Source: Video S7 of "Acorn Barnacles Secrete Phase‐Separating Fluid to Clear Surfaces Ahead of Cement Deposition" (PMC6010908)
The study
The authors use confocal microscopy of live acorn barnacles (Amphibalanus amphitrite), kept in artificial seawater with several fluorescent probes, to follow the chemistry and events at the edge of the base where the animal meets the surface during growth and moulting.

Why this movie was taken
It shows a juvenile barnacle (Barnacle #5, 2 weeks after metamorphosis) growing on a glass-bottomed dish, in a case where part of the leading edge is not in close contact with the glass. Blue: DAPI, nucleic acids (cuticle and ducts can also autofluoresce in this channel). Green: Bodipy 493/503, neutral lipids. Red: Alexa Fluor 555 NHS, which the paper calls a primary amide probe and uses to show protein. Single panel, four stitched fields (2×2), 248 × 248 µm, 100× oil objective; one stack every 15 min over 18 h. No clock or labels in the frames; the barnacle appears to be on the right and the surrounding biofilm on the left (inferred, not labelled).

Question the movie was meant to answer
What happens at the barnacle's edge, on the nearby surface and under the base over time when the edge is not fully touching the glass?

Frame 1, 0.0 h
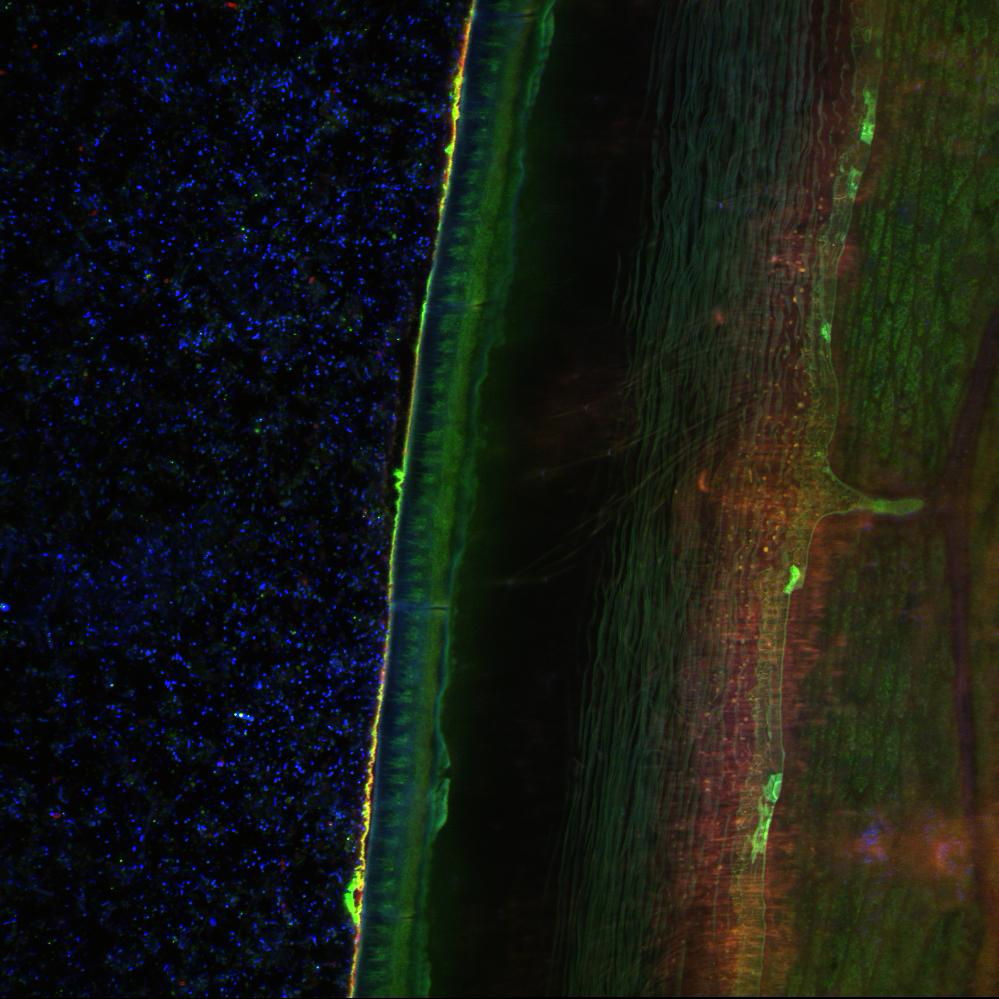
An acorn barnacle widens its base by adding new cuticle at its rim, where epithelium secretes and stretches the cuticle through repeated moult cycles. Behind the rim, it lays down protein cement and, in this species, a calcified base plate. The rim must advance over glass already occupied by microbes, so adhesion depends on what the animal does to that film and water layer. This movie asks how lipid, protein and cuticle behave over 18 h when the rim does not fully touch the glass.

At the start, DAPI-positive puncta, mostly bacteria-sized, crowd the glass right up to the animal, with only a narrow bare strip beside parts of the rim. The rim carries a thin coat rich in Bodipy-stained lipid and NHS-labelled protein, with a few lipid-rich clumps. Behind it lies a cuticle band about 20 µm wide, where a DAPI-channel signal, probably autofluorescence, meets a lipid-stained fringe. The dark zone further in is probably base raised out of the focal plane, though weak labelling could also explain it. Beyond it, wavy lines parallel to the rim suggest folded cuticle, giving way to protein-rich material and a lipid-stained border with a side branch, possibly a duct. One frame cannot show whether anything is being secreted.

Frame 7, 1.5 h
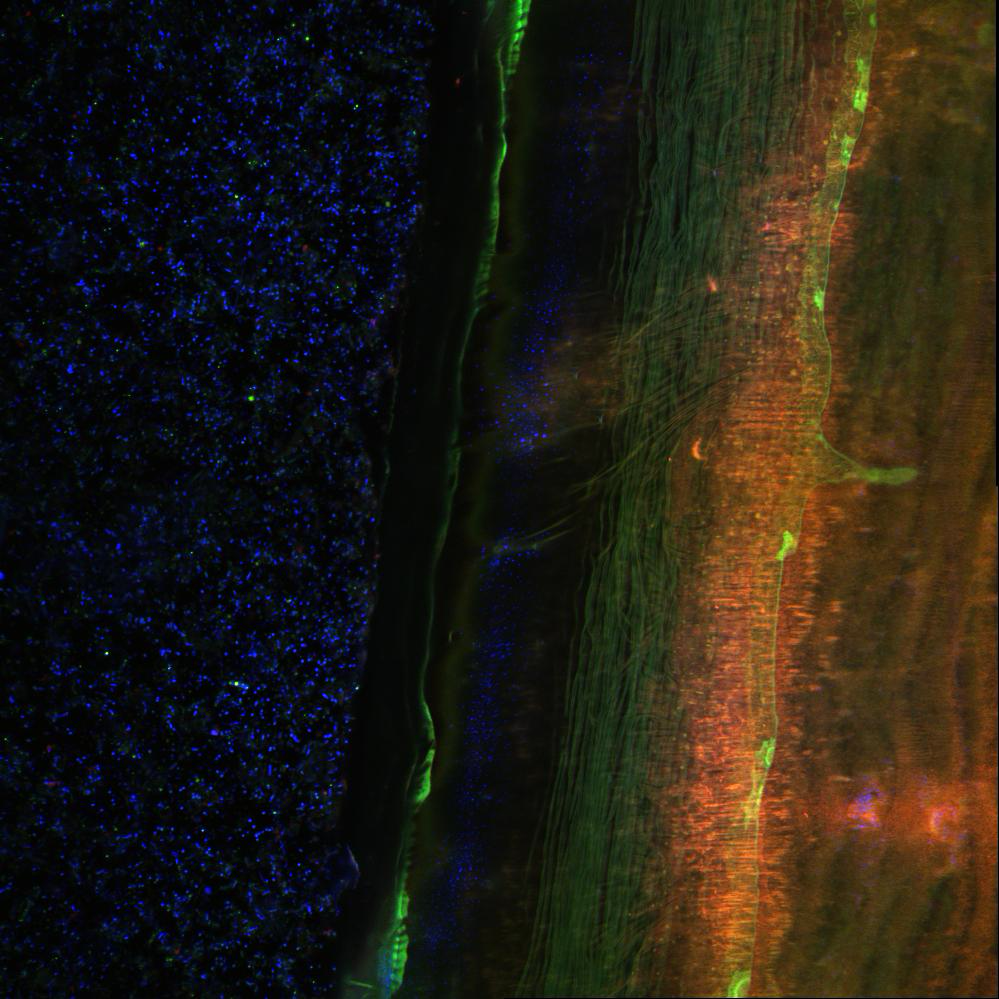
The barnacle's outer cuticle band probably lifts off the glass or is being lost, opening a wider gap beneath the edge. By about 0.5 h its pleated texture becomes patchy and more lipid-stained, and over the next half hour the band darkens and the lipid- and protein-rich rim coat thins. The thinning coat slides outward by about 2–3 µm to the biofilm's edge while the base further in stays put, so this is not retraction of the animal. The band's lipid-stained inner border, about 14–17 µm behind the original rim, brightens and then fades in turn. One end of the rim keeps a bright piece of band, so the change is not uniform. In this species the old basal cuticle partly degrades during a moult as new cuticle forms above it (PMC11293433), a possible cause here.

The band leaves a strip almost free of bacteria-sized puncta, so that glass was probably cleared or never colonised. From about 1 h, DAPI-positive puncta appear beneath the formerly dark zone, supporting a raised base there; they may be bacteria newly reached by dye or seawater. The biofilm stays sharp, arguing against large focus drift.

Further in, NHS-labelled protein brightens into short streaks perpendicular to the rim, reflecting secretion, dye entry or focus.

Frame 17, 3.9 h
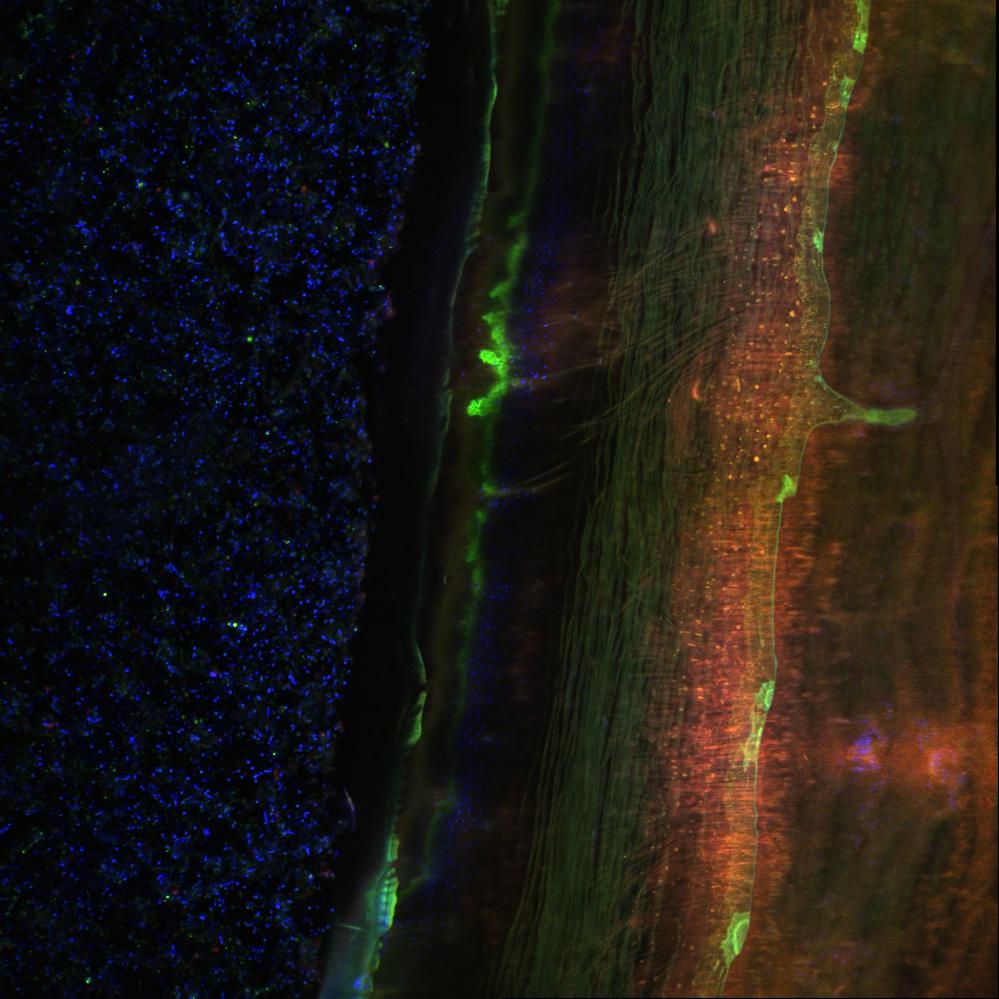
The barnacle is probably releasing a lipid-rich secretion into the gap beneath its raised edge. Bodipy signal first gathers by about 1.9 h at one spot roughly 25 µm inside the original rim and 10 µm inside the surviving lipid-stained border of the old cuticle band. It intensifies by 2.7 h, then extends along the margin and bulges outward in rounded lobes by 3.9 h. That growth and lobed outline suggest a fluid that mixes poorly with seawater, able to displace water and microbes. The DAPI-positive puncta now lie mainly on its inner side and look sparser beside the brightest lobes, but the frames do not show them being swept away. Lipid already present and moving into focus is a weaker alternative.

The band's old inner border stays visible until it dims at 3.9 h. Relative to fixed biofilm spots it shifts outward by only about 1 µm, so the base has not measurably expanded.

Further in, the NHS-labelled streaks dim, and small spots carrying both lipid and protein stand out from about 2.7 h. They could be secretory vesicles, gland openings or droplets.

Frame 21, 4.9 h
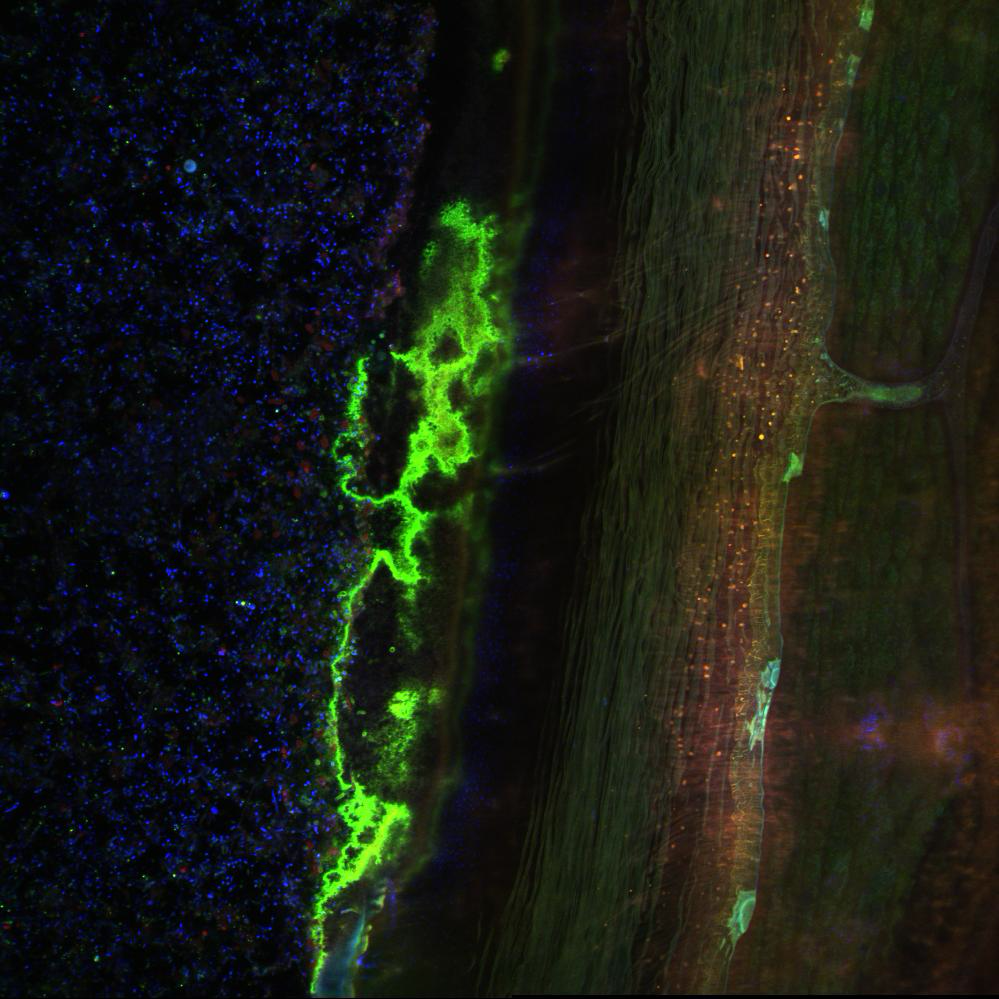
The barnacle now floods the gap with lipid-rich fluid, which largely rules out old lipid drifting into focus. The band's remaining inner border fades almost entirely by 4.1 h, while Bodipy signal swells at a second site, against the piece of cuticle band that still holds at one end of the rim. By 4.4 h lipid loops out from the first site, and over the next half hour both spread and join across formerly empty glass. Lobes, dark holes and sharp borders suggest an oily phase separating from seawater, though pressure and trapped water could also shape them.

The fluid reaches the biofilm and runs along its edge as a thin thread, advancing tens of micrometres in 15 min. DAPI-positive puncta lie against this thread, so it is probably wetting or trapping bacteria, but large-scale clearing is not yet visible.

Further in, NHS-labelled protein dims while the side branch extends into a longer channel, strengthening the duct reading; radially arranged capillary ducts at this interface are known in the species (PMC6287898). A focal change or shift of the base could explain both.

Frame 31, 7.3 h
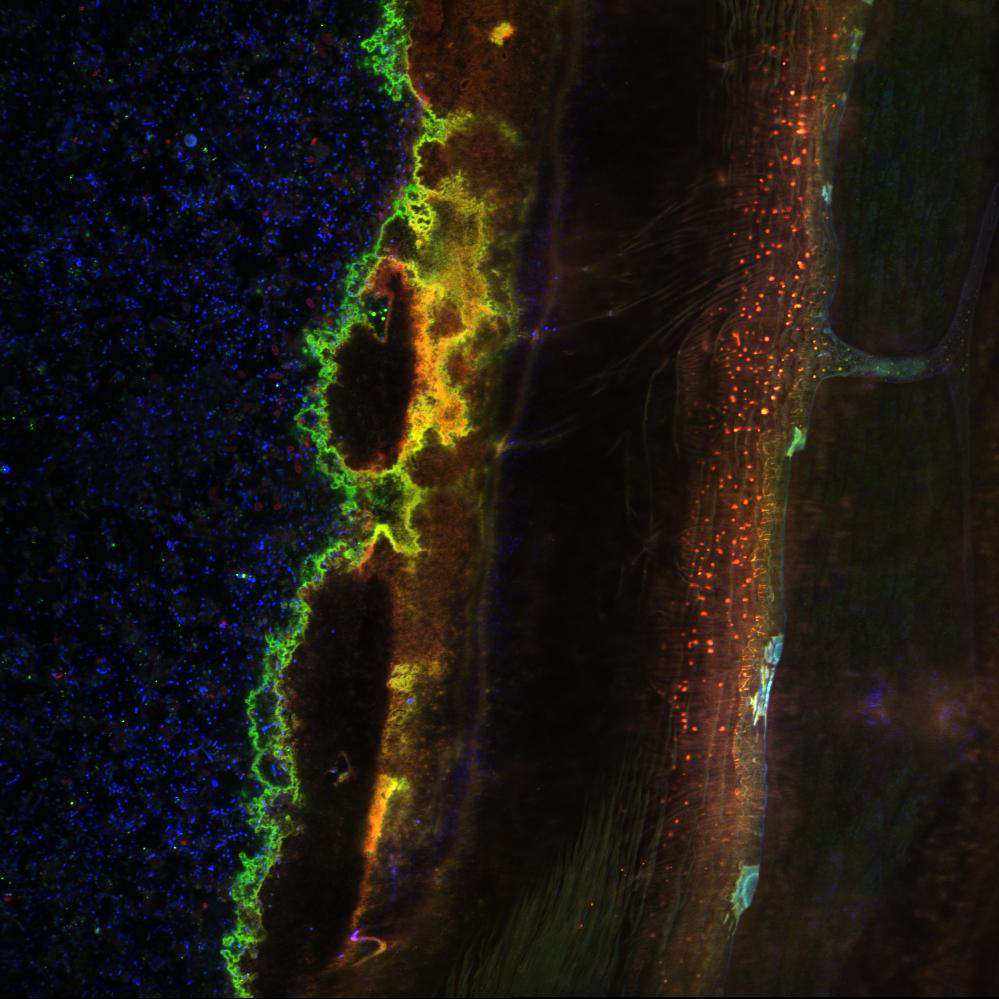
The barnacle's lipid-rich secretion now invades the biofilm and clears it. New Bodipy-stained lobes push past the first thread by 5.4–5.6 h, with bacteria still between the two fronts. By 6.1 h that zone is darkening, and by 7.3 h a front about 20 µm further out borders glass nearly free of DAPI-positive puncta. The bacteria were probably lifted, swept ahead or engulfed, though lysis is possible; the front's convoluted shape fits an unstable fluid interface.

The dark pockets also lack lipid and protein label, and they widen inward as the first deposit is trimmed back, so an unlabelled fluid may be filling them.

Under the rim, the remaining deposit gains NHS-labelled protein while Bodipy fades, suggesting that protein follows lipid onto the surface. Bleaching or delayed dye entry could contribute.

Further in, protein-rich spots multiply and enlarge from about 6.1 h, consistent with filling secretory structures, while the pleated cuticle darkens, probably lifting or leaving focus.

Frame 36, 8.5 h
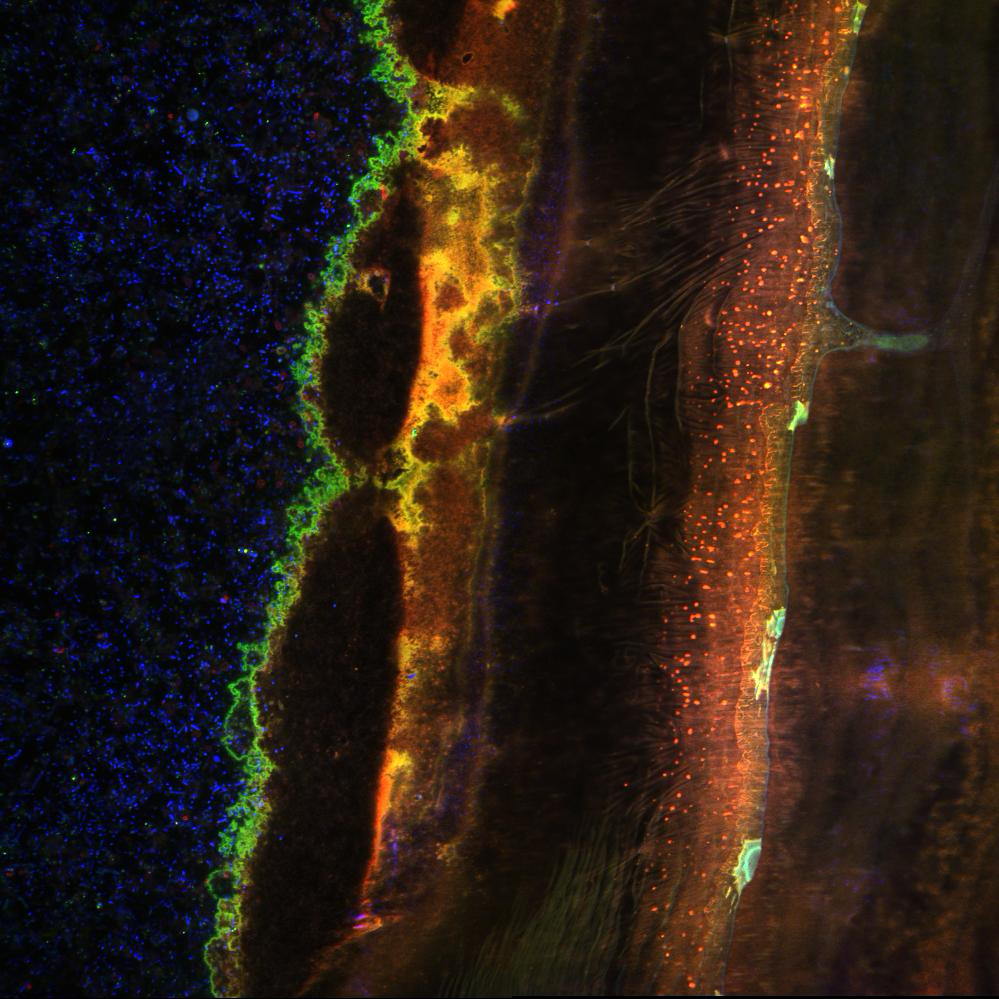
The advancing lipid front now catches up where it had lagged, so the secretion clears a nearly continuous strip of glass. Relative to fixed biofilm spots, the recess between the two dark pockets and the flank above the upper one advance about 9 µm, mostly after 7.8 h. The farthest bulge also pushes out a thin new lobe, gaining about 5 µm after 8.0 h, while the other bulge gains only about 2 µm. Spread is therefore uneven, stepwise and much slower than the first surge, perhaps as lipid supply falls or biofilm resists. Bacteria ahead hold position until the front arrives, and few puncta remain behind it. No thick bank of bacteria builds up, which favours engulfment, lifting or lysis over simple sweeping.

The pockets lengthen and the lipid bridge between them thins and has nearly broken by 8.5 h. The deposit under the rim keeps its lobed outline while NHS-labelled protein gains on Bodipy, so this material may be setting in place.

Further in, diffuse NHS-labelled protein around the spots jumps within the last 15 min, just as the distal duct fades. Such a sudden paired change points to focus or contact rather than steady secretion.

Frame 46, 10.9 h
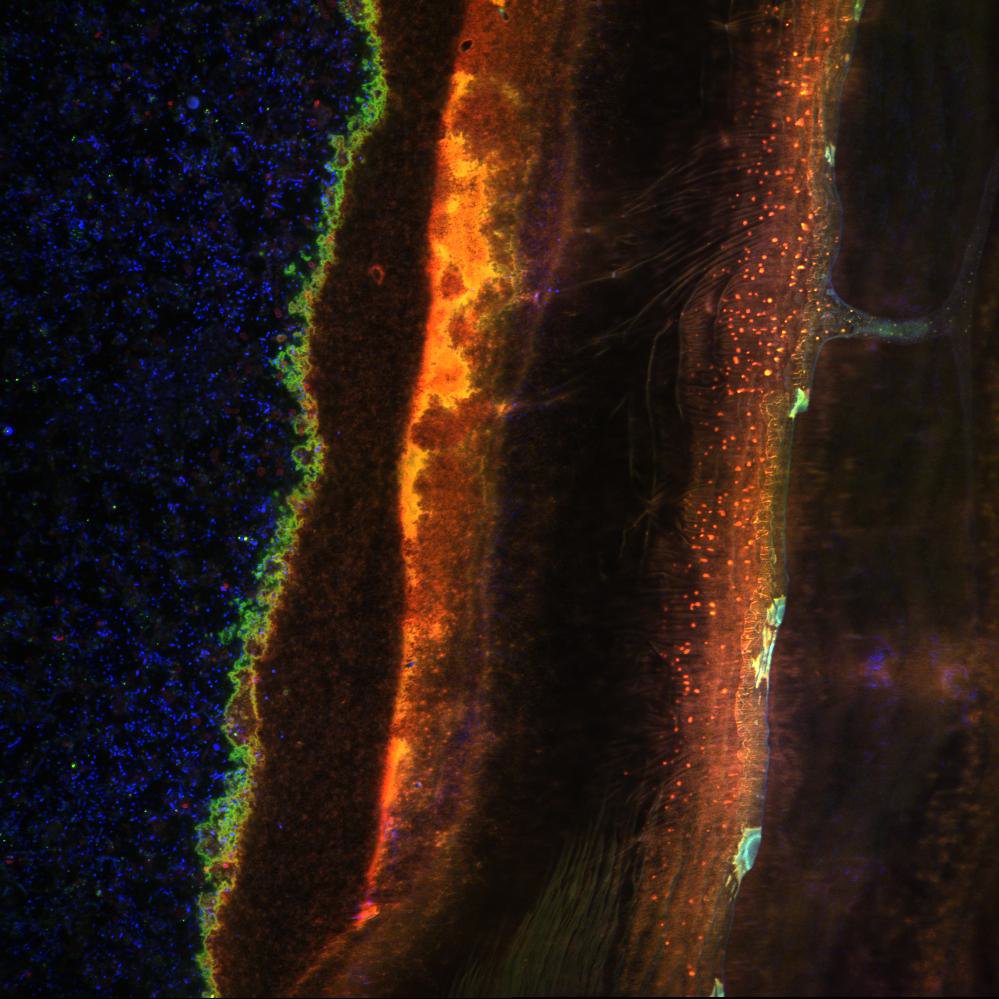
The lipid front now separates completely from the barnacle, leaving one continuous cleared strip. The bridge between the pockets breaks by about 9.2 h and the last attachment further along the rim by 9.7 h. Around that last attachment the front advances about 9 µm, while at the former bridge it gains only about 2 µm and its farthest bulge hardly moves, so it straightens, probably as interfacial tension and the biofilm ahead even it out. Its advance continues for a while beside the last attachment after release, so a lipid tether is not needed to move it; an unlabelled fluid filling the strip could be pushing.

The cleared strip gains a faint, even NHS signal, nearly doubling over this interval, and the front's inner side also picks up label, suggesting that protein-bearing fluid or a thin film follows the lipid. A small ring keeps its place as it shrinks and loses lipid, so it is probably stuck to the glass.

The deposit beneath the rim acquires a smooth, sharp, protein-rich outer border while its inner lobes persist. It may be consolidating as adhesive or being moulded by the cuticle; continued dye uptake could contribute.

Further in, the distal duct reappears, so its earlier fading was reversible, perhaps from focus or changing contents.

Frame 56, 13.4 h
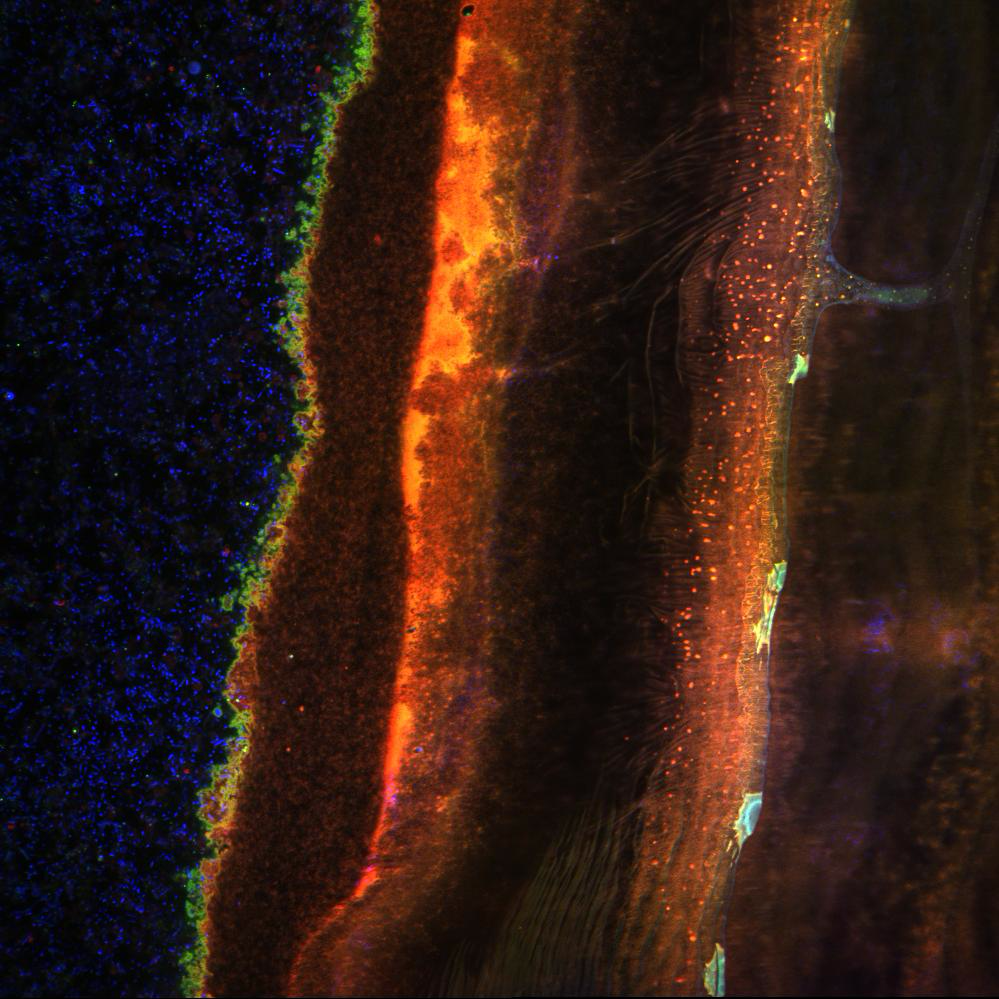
The barnacle's edge moves from clearing glass to building up protein, both beneath the rim and across the strip it has cleared. Most of the lipid front has stopped, but near its last attachment it still creeps outward by about 3–5 µm, slowing by about 13 h. Advance after the lipid tether broke means the front was not simply stranded; unlabelled fluid behind it or relaxing surface tension could have driven it. Bacteria just ahead stay put and remain DAPI-positive, so the secretion seems to clear only what it reaches, with no visible kill zone beyond.

In the cleared strip NHS signal rises by about 40% and becomes finely granular, with grains increasingly fixed to the glass. This suggests a protein film settling there, though slow dye uptake by material already present would look the same. Along the front Bodipy stays near its earlier level while NHS label gains, so lipid may be gaining a protein coat. The stranded ring shrinks to a protein-labelled speck.

Beneath the rim, NHS-labelled protein fills formerly dim patches, and its sharp outer border now continues around the curve at the far end. That border moves by at most about 1 µm, and inward, which fits adhesive or new cuticle consolidating in place rather than expansion.

